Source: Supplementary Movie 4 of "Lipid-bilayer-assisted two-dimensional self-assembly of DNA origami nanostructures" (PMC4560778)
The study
The authors place flat DNA origami units on a mica-supported bilayer of the zwitterionic lipid DOPC, in buffer containing Mg2+, and use high-speed atomic force microscopy (AFM) to study how the units behave and arrange there. No cells are involved.

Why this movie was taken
It tests whether a lattice already on the bilayer can be modified in place. The units are cross-shaped, blunt-ended origami with eight biotinylated staple strands each, designed so that two biotins surround each corner of the cross's centre square. During continuous scanning of one area, 15 µl of buffer with 20 µM streptavidin was injected into 135 µl of imaging buffer (final 2 µM) at 65 s. Single greyscale AFM panel, no fluorescent marker; by usual AFM convention, brighter means higher. Image size 400 × 300 nm; one frame every 5 s; printed clock 0 to 190 s. The caption does not name the biotin design; it is taken from the main text.

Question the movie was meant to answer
Does the appearance of the lattice surface change after streptavidin is injected, and if so, when and where?

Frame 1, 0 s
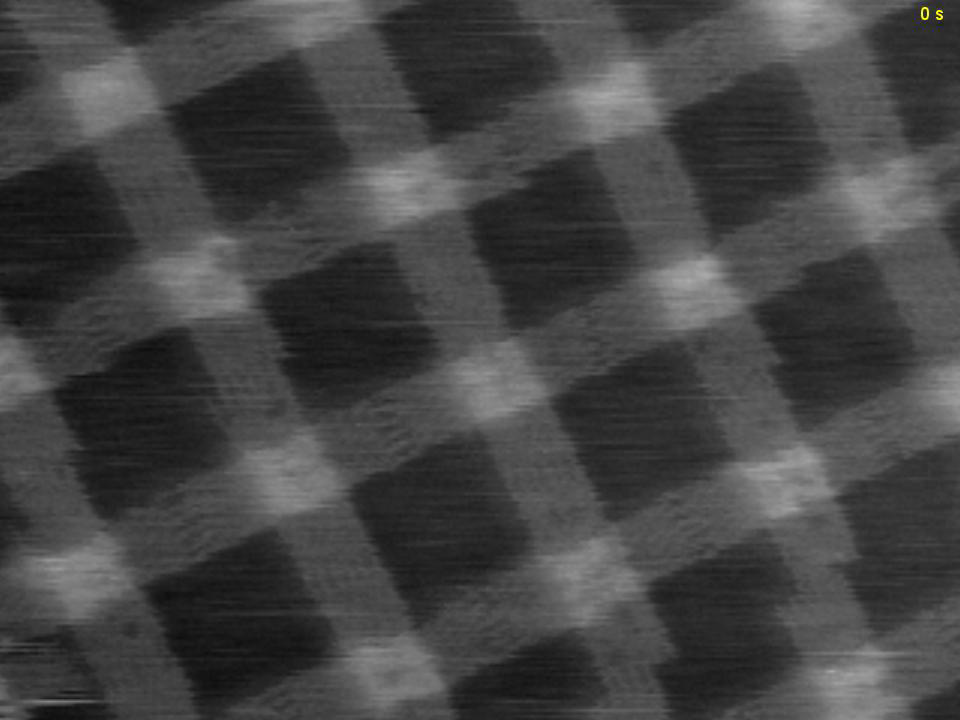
This is a two-dimensional DNA crystal resting on a fluid lipid bilayer. Each cross-shaped origami unit is a set of DNA helices folded by staple strands, and its arms end in blunt helix ends that can stack on those of neighbouring crosses. DOPC carries no net charge, so Mg2+ probably bridges lipid phosphates and the DNA backbone, holding units weakly enough for them to move and correct their packing as they assemble.

The lattice is already assembled: arms run continuously from cross to cross, centres repeat about every 90 nm, and the low, roughly square openings between them probably expose bare bilayer. The centre squares already stand higher than the arms, as expected where the two arms of a cross overlap, so their brightness is not protein. They look fairly even, with no distinct particles at their corners. Order is good, apart from a poorly resolved patch with scan streaks at the lower left edge, which could be a defect or loosely held material.

The experiment asks whether this finished lattice can still take on cargo. Streptavidin, a tetramer about 5 nm across, binds biotin almost irreversibly, and paired biotins surround each centre-square corner. If they are accessible, new height should appear there after injection at 65 s; this frame is the protein-free baseline.

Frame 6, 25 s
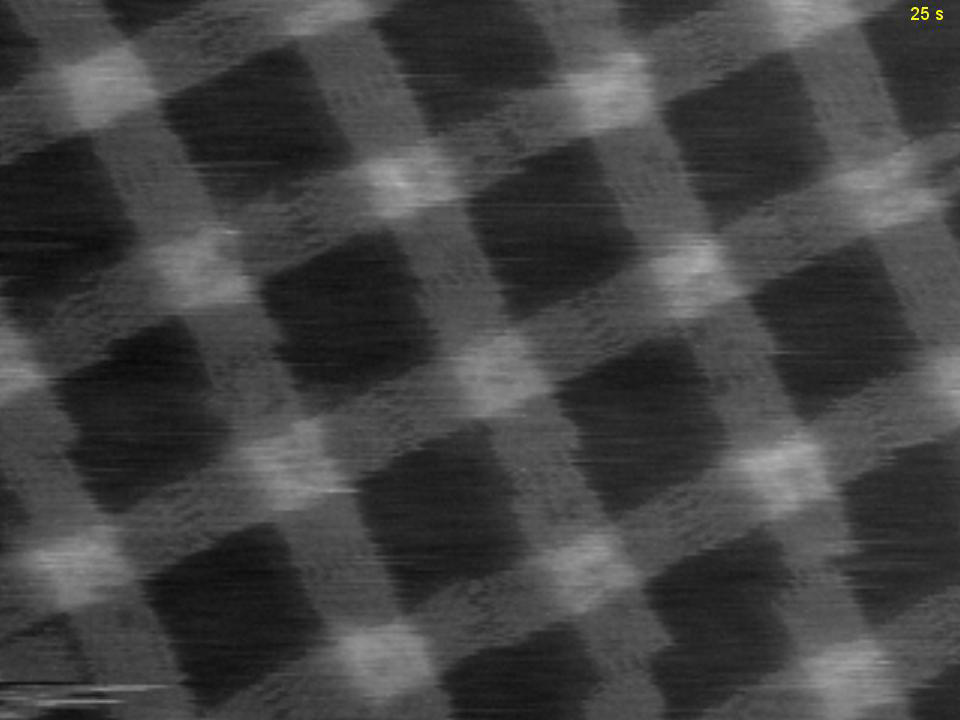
The lattice holds steady through these first 25 s, still without streptavidin. Every cross in view keeps its neighbours, no unit leaves or joins, and the arms stay continuous at their junctions. Mg2+-mediated adsorption to DOPC is weak enough to let origami move, so this persistence probably reflects cooperativity: each cross is held by stacked ends on several sides, and escaping would mean breaking several contacts almost at once. The small common displacement of all the crosses keeps their spacing, so it is either instrument drift or the sheet moving as one, not rearrangement.

The centre squares remain raised and vary only within scan-to-scan flicker, with no distinct particles at their corners. Repeated tip passes alone therefore neither break up the lattice nor create corner features, which is the control needed for the injection. In the poorly resolved patch at the lower left edge, streaks come and go between scans, favouring loosely held, moving material there, though unstable tip contact could look similar.

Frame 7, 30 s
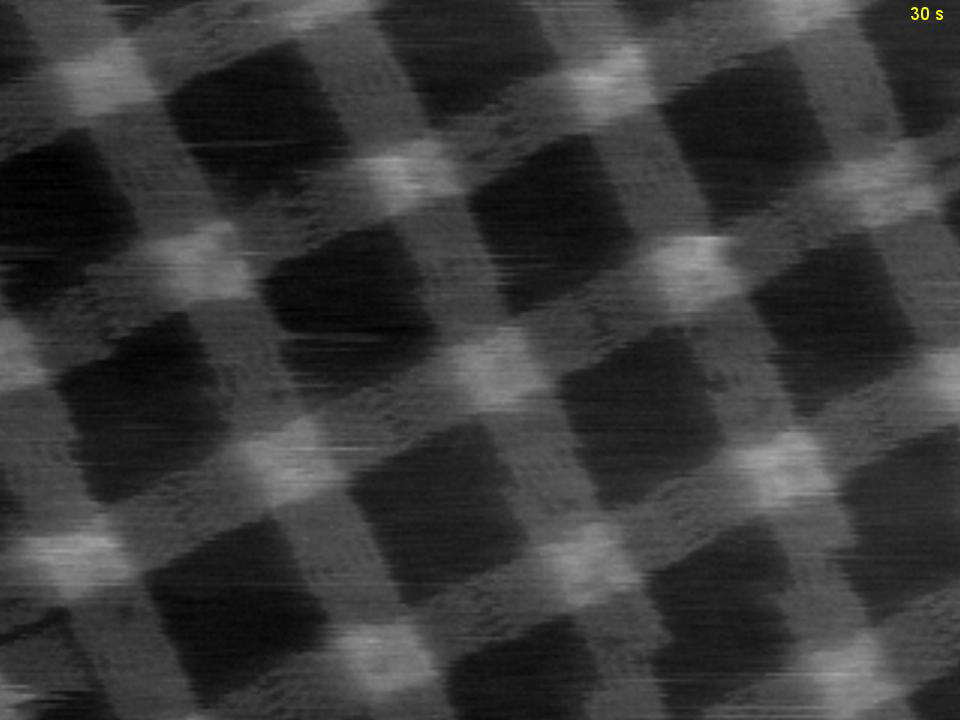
The lattice does not visibly change over these 5 s, and streptavidin is still 35 s away. Every cross keeps its neighbours and its spacing, so the stacked contacts hold. Midway along one arm, between two centre squares, a faint dip persists in both scans. This is about where two crosses should meet end to end, so it may be a small gap in the stacking or a few frayed helix ends, though it is close to the noise. The arm stays continuous around it.

The centre squares still carry no distinct corner particles. One has a sharper upper edge in this scan, but that edge follows the scan line, so it is probably a brief shift in tip tracking rather than new material. The bilayer openings look slightly lower together with parts of the arms, which suggests a height-offset change, not membrane thinning. The biotin sites thus still show their protein-free baseline.

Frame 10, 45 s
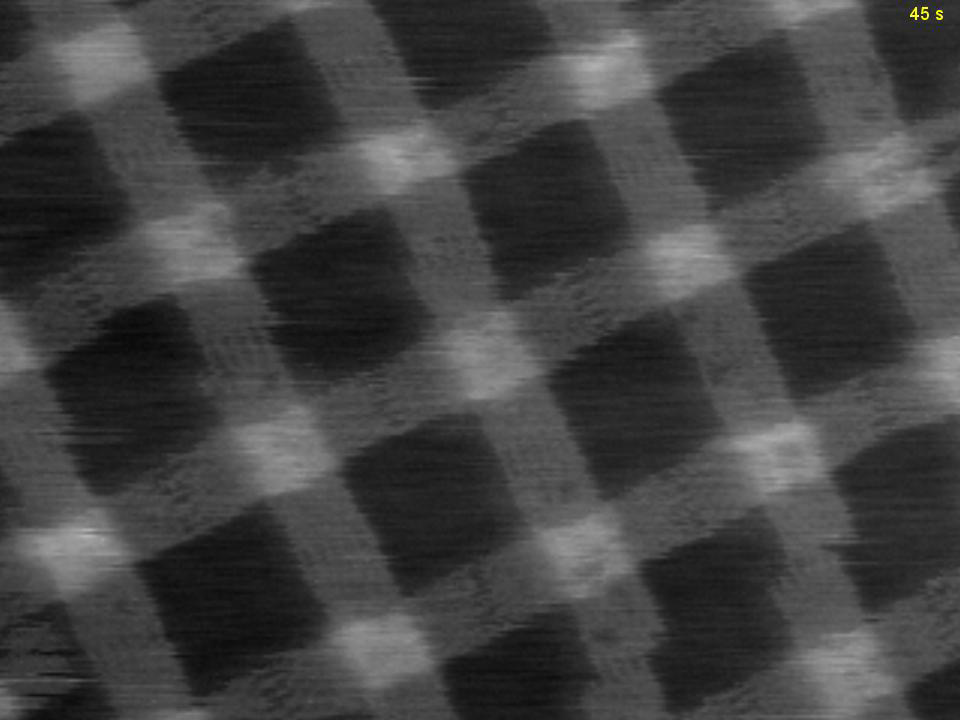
The lattice is still in its protein-free state, 20 s before injection, and nothing rearranges over these 15 s. All the crosses shift together by only a few nanometres, far less than the roughly 90 nm repeat, and every junction survives, so the blunt-end contacts still hold. The shallow dip along one arm stays at the same place in the lattice, which favours a small fixed flaw in the DNA over noise. The brief streaks that crossed two bilayer openings at 30 s do not persist, so nothing has stayed bound there.

The unresolved patch at the lower left now looks like material at about arm height lying partly within what should be an opening, broken by dark lines in this scan. It may be a loosely held origami unit or part of one that the tip displaces, although poor tracking remains possible. The centre squares vary in shape between scans but gain no lasting corner particles.

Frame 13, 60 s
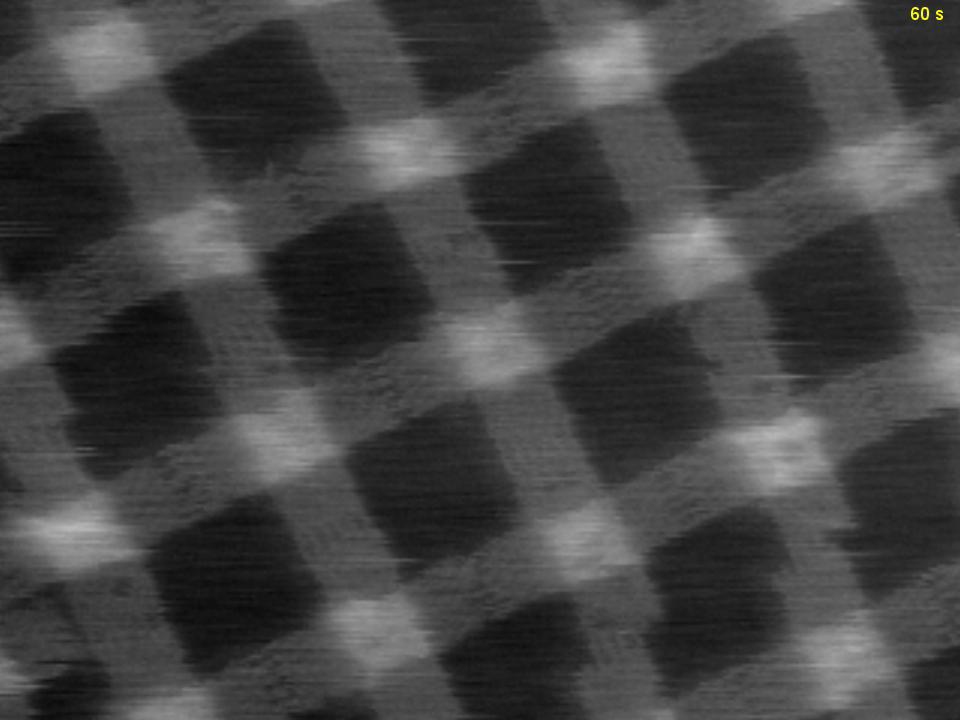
The lattice reaches the end of its protein-free period unchanged, 5 s before injection. Every junction persists while the crosses shift together by only a few nanometres, so no unit exchanges. Some arm edges stay ragged roughly midway between centres, where neighbouring crosses should meet; slightly offset or frayed helix ends there probably do not weaken the sheet enough to open it.

The clearest difference is in the lower-left opening. The material there was broken by dark streaks at 45 s, but now forms a smoother patch at about arm height, separated from the adjacent arm by a narrow dark gap. This strengthens the reading of real DNA, perhaps a trapped or misplaced origami unit that has settled for the moment, although steadier tip contact would also smooth it.

The centre squares still differ in brightness, and one has an uneven, brighter edge, but none gains lasting corner particles. Any streptavidin signal must exceed this existing unevenness and persist across scans.

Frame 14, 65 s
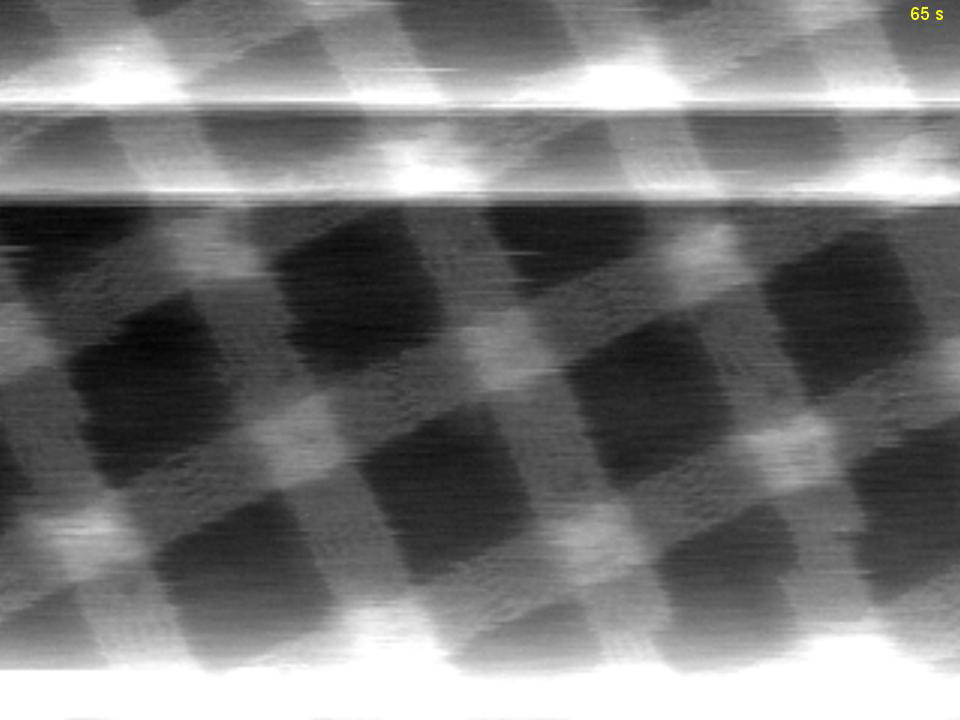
The lattice withstands the injection of streptavidin, but the loose material in the lower-left opening does not stay. At 60 s it stood at nearly arm height; now the readable part of the same opening is as low as the neighbouring one, so bare bilayer is probably exposed there. The material had persisted for at least 60 s, so the jolt or flow of injection probably swept it off. It was held only by weak Mg2+-mediated adsorption to DOPC, perhaps with a poor contact to one arm, while each cross also has stacked ends on several sides. Removal by the tip remains possible.

The bright bands raise bilayer and DNA alike across whole scan lines, so they are a height offset from the added liquid disturbing the cantilever, not protein coating the surface. Arms can be followed through the upper bands, and in the calmer middle every junction survives with a common shift of about 5 nm.

In that calm region the centre squares keep their earlier height, without distinct corner particles. Streptavidin probably still has to mix through the buffer and reach the biotins. The lowest strip is saturated and cannot be read.

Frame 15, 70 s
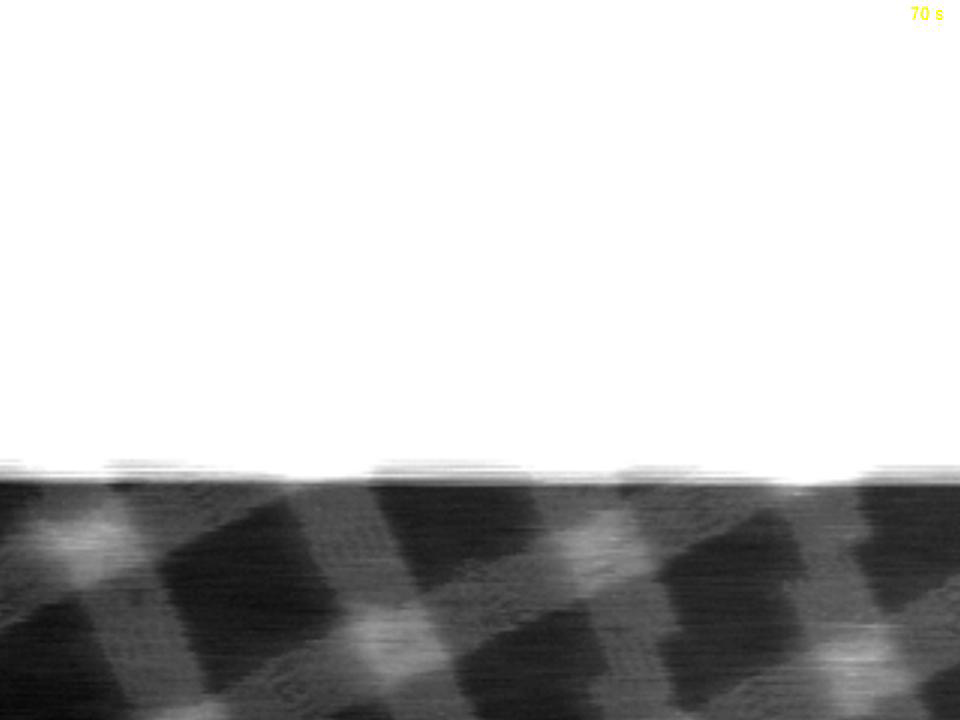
The lattice comes through the injection intact where it can be seen, and streptavidin is not yet visible on it. The saturated part probably continues the jolt that began at the bottom of the last scan: if scanning runs downward, the offset lasted about 3 s before the tip recovered. It hides bilayer and DNA alike, so it says nothing about protein coverage. In the readable strip, the crosses sit within a few nanometres of their earlier positions and their arms still join, so the flow did not shear the stacked contacts or slide the sheet appreciably over DOPC.

The lower-left opening is now seen more fully and is clear, as low as its neighbour, with a clean edge along the adjacent arm. The sheet has shifted by only about 3 nm, so drift does not explain this: the loose material has left. A piece that lacks the full set of stacked contacts is thus lost while its neighbours stay, which supports the idea that cooperative stacking, more than adsorption alone, holds the lattice.

The visible centre squares keep soft outlines without distinct corner particles. Streptavidin is probably still mixing, or bound too sparsely or mobile to resolve.

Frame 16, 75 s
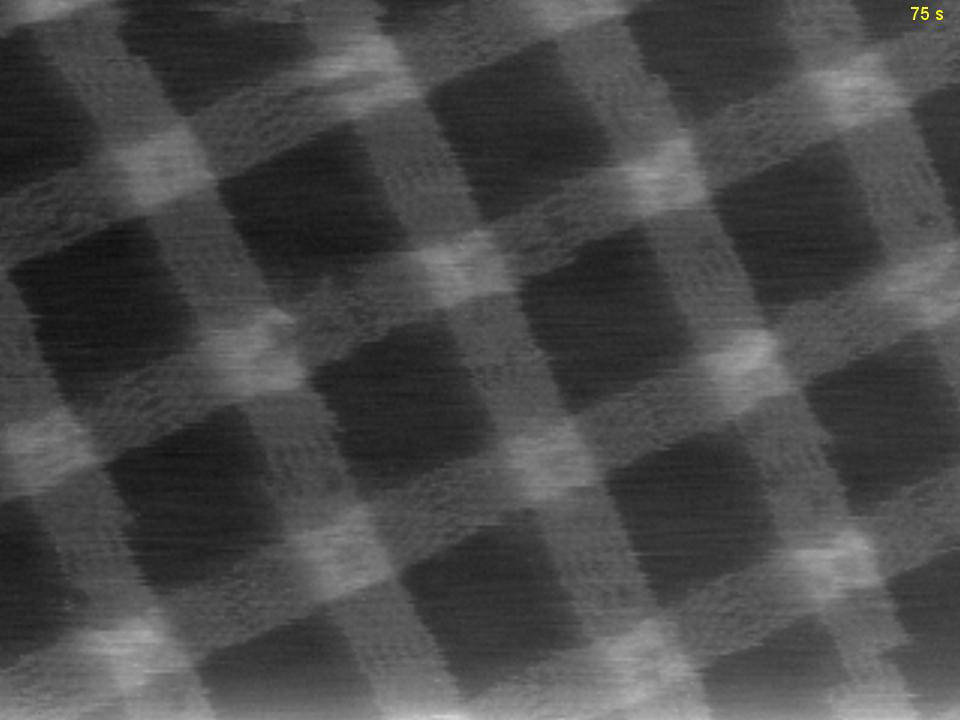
The lattice has come through the injection as one connected sheet, and streptavidin has still not clearly marked it about 10 s later. With the whole field readable again, arms run unbroken from cross to cross and both repeats (about 86 and 90 nm) are unchanged, so the stacked ends and Mg2+-mediated hold survived.

The sheet now lies about 46 nm from its place in the last scan, far more than the earlier few nanometres. Fixed flaws, such as one ragged arm edge and an uneven centre, identify the same crosses, so the distance is not blurred by the repeating pattern. The jump falls between two scans and distorts neither, so it was abrupt rather than slow drift. The sheet may have slipped as a unit over fluid DOPC, or the stage may have stepped after the disturbance; no mica-fixed mark separates these. The opening that held the loose material has moved out of view.

The arms show fine helix-scale texture, and most centres remain soft squares. The jagged centre with a small projecting corner already had that shape at 60 s, so it is a feature of that cross, not a first streptavidin.

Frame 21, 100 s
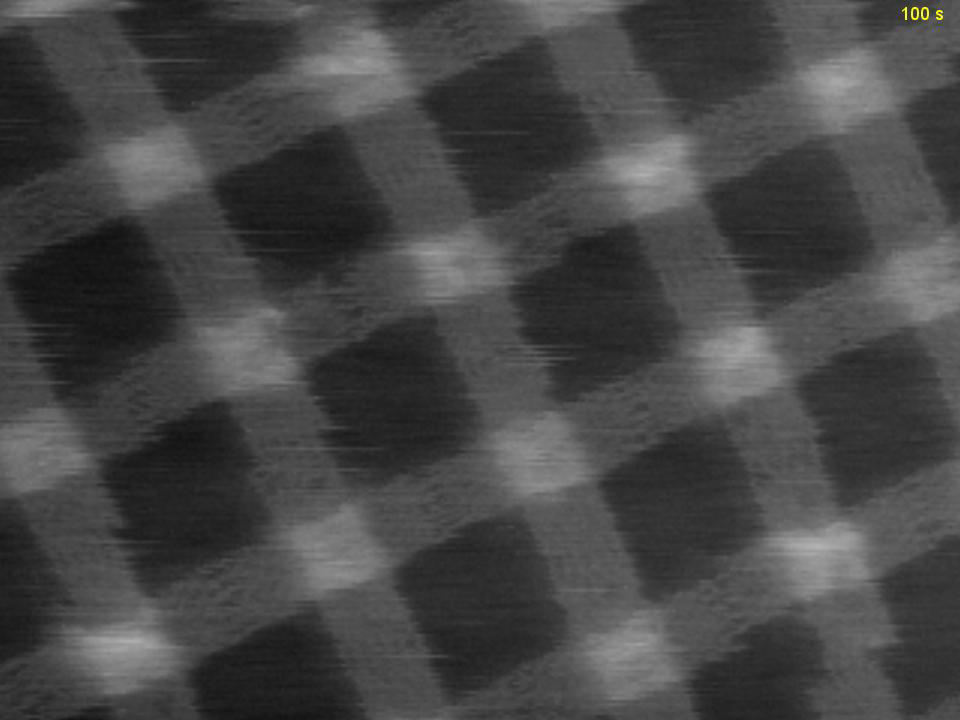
The lattice stays connected and still shows no lasting streptavidin, 35 s after injection. At 80 s the tip briefly lost good contact over the lower half of the scan, smearing centres and openings alike. At 85 s every junction there is back in place, so this was a tracking lapse and the sheet was not damaged.

Two lower crosses have bright, uneven centres that could be mistaken for uptake. Both were already among the taller centres before injection, and the right-hand one already had its raised upper part, so this relief probably belongs to how those two crosses are folded or seated on the bilayer. The other centres have not gained height, and no particles sit at their corners. The biotin sites therefore still look empty, although protein that comes and goes between scans would be missed.

The bilayer openings stay low and square, so protein is not visibly accumulating on DOPC. Their short bright streaks could be streptavidin briefly meeting the tip, or unstable contact. The crosses moved together by only about 4 nm, so the large displacement seen at 75 s has not continued.

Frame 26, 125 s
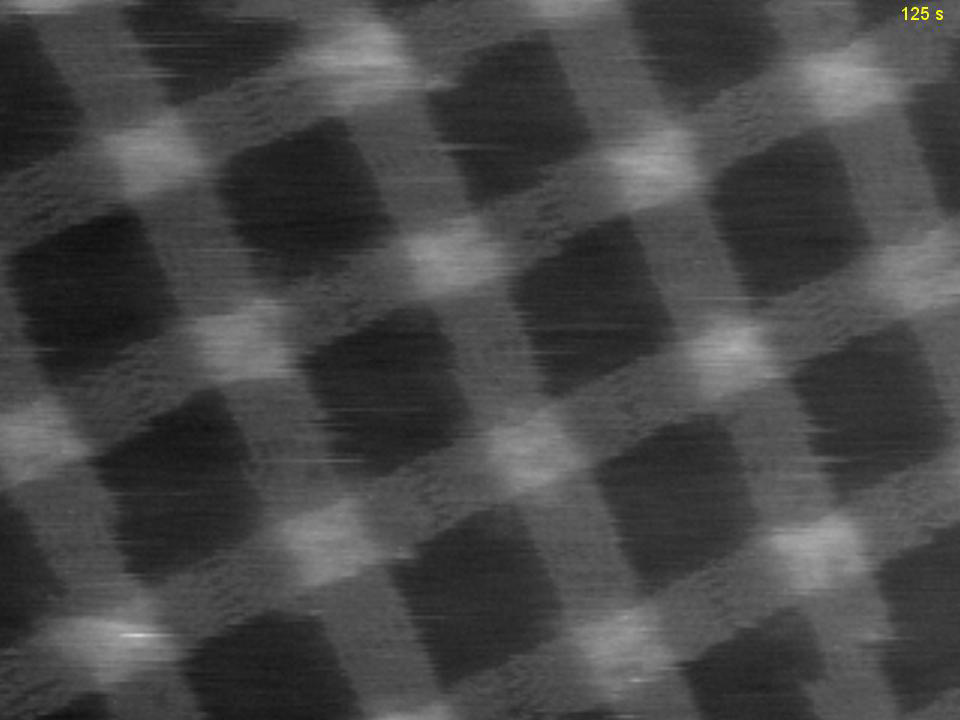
Streptavidin may be just starting to reach the lattice 60 s after injection. Small bumps now project from one corner of two centre squares, over the edge of the bilayer opening. One was already there in the previous scan. These are the corners that carry paired biotins, so they are the first plausible binding sites, though two sites over one or two scans do not establish binding. The rest of the lattice keeps nearly square openings and its earlier relief, so there is no general coat.

The sharp streak across the lower-left centre spans only a few scan lines, so it may be a passing protein or a tracking spike. Brief contacts do not exclude real binding: in other work, high-speed AFM scanning itself detached streptavidin held by a single biotin, and less often by two (PMC7496922).

Reported association rates (PMC6394990) imply that 2 µM streptavidin should occupy a free biotin within seconds. The delay therefore probably reflects slow transport: diffusing even 0.1 mm takes on the order of a minute. Poorly accessible biotins could also contribute. Every arm junction persists, and the crosses shift together by only about 3 nm.

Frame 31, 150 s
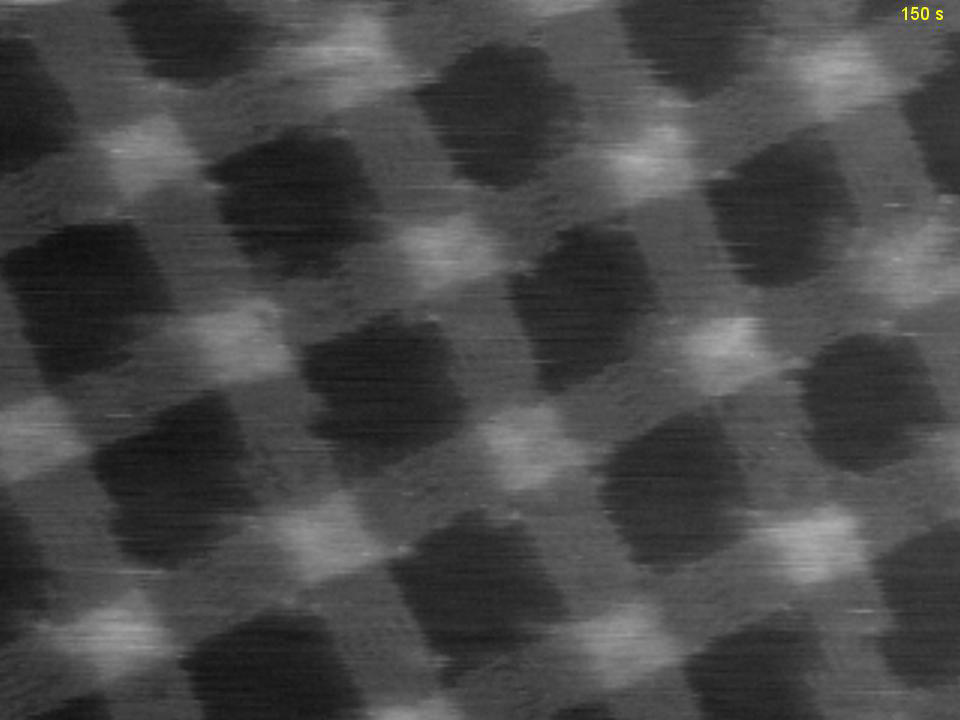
Streptavidin is probably now binding across the lattice. At 125 s the bilayer openings had mostly sharp corners. From about 135-140 s, 70-75 s after injection, corners begin to fill where arms meet a centre square, and by now most are rounded, with the right side somewhat ahead. Those inner corners are where the paired biotins lie. One opening on the right kept fairly sharp corners at 145 s and has lost them 5 s later.

Small raised specks appear at the same corners and return at the same lattice positions in scan after scan, as expected for protein held by biotin and unlike the earlier streaks. I looked mainly for height on top of the centres, but the centres gain none; protein held beside them, over the bilayer edge, instead fills the opening's corners. The openings keep their width between mid-sides, about 58 nm, so a blunter tip, which would narrow them all round, is an unlikely cause.

Some corners remain bare, so occupancy is still partial. A few streaks on arms may be passing protein. Every cross keeps its neighbours, so this uptake has not disrupted the lattice.

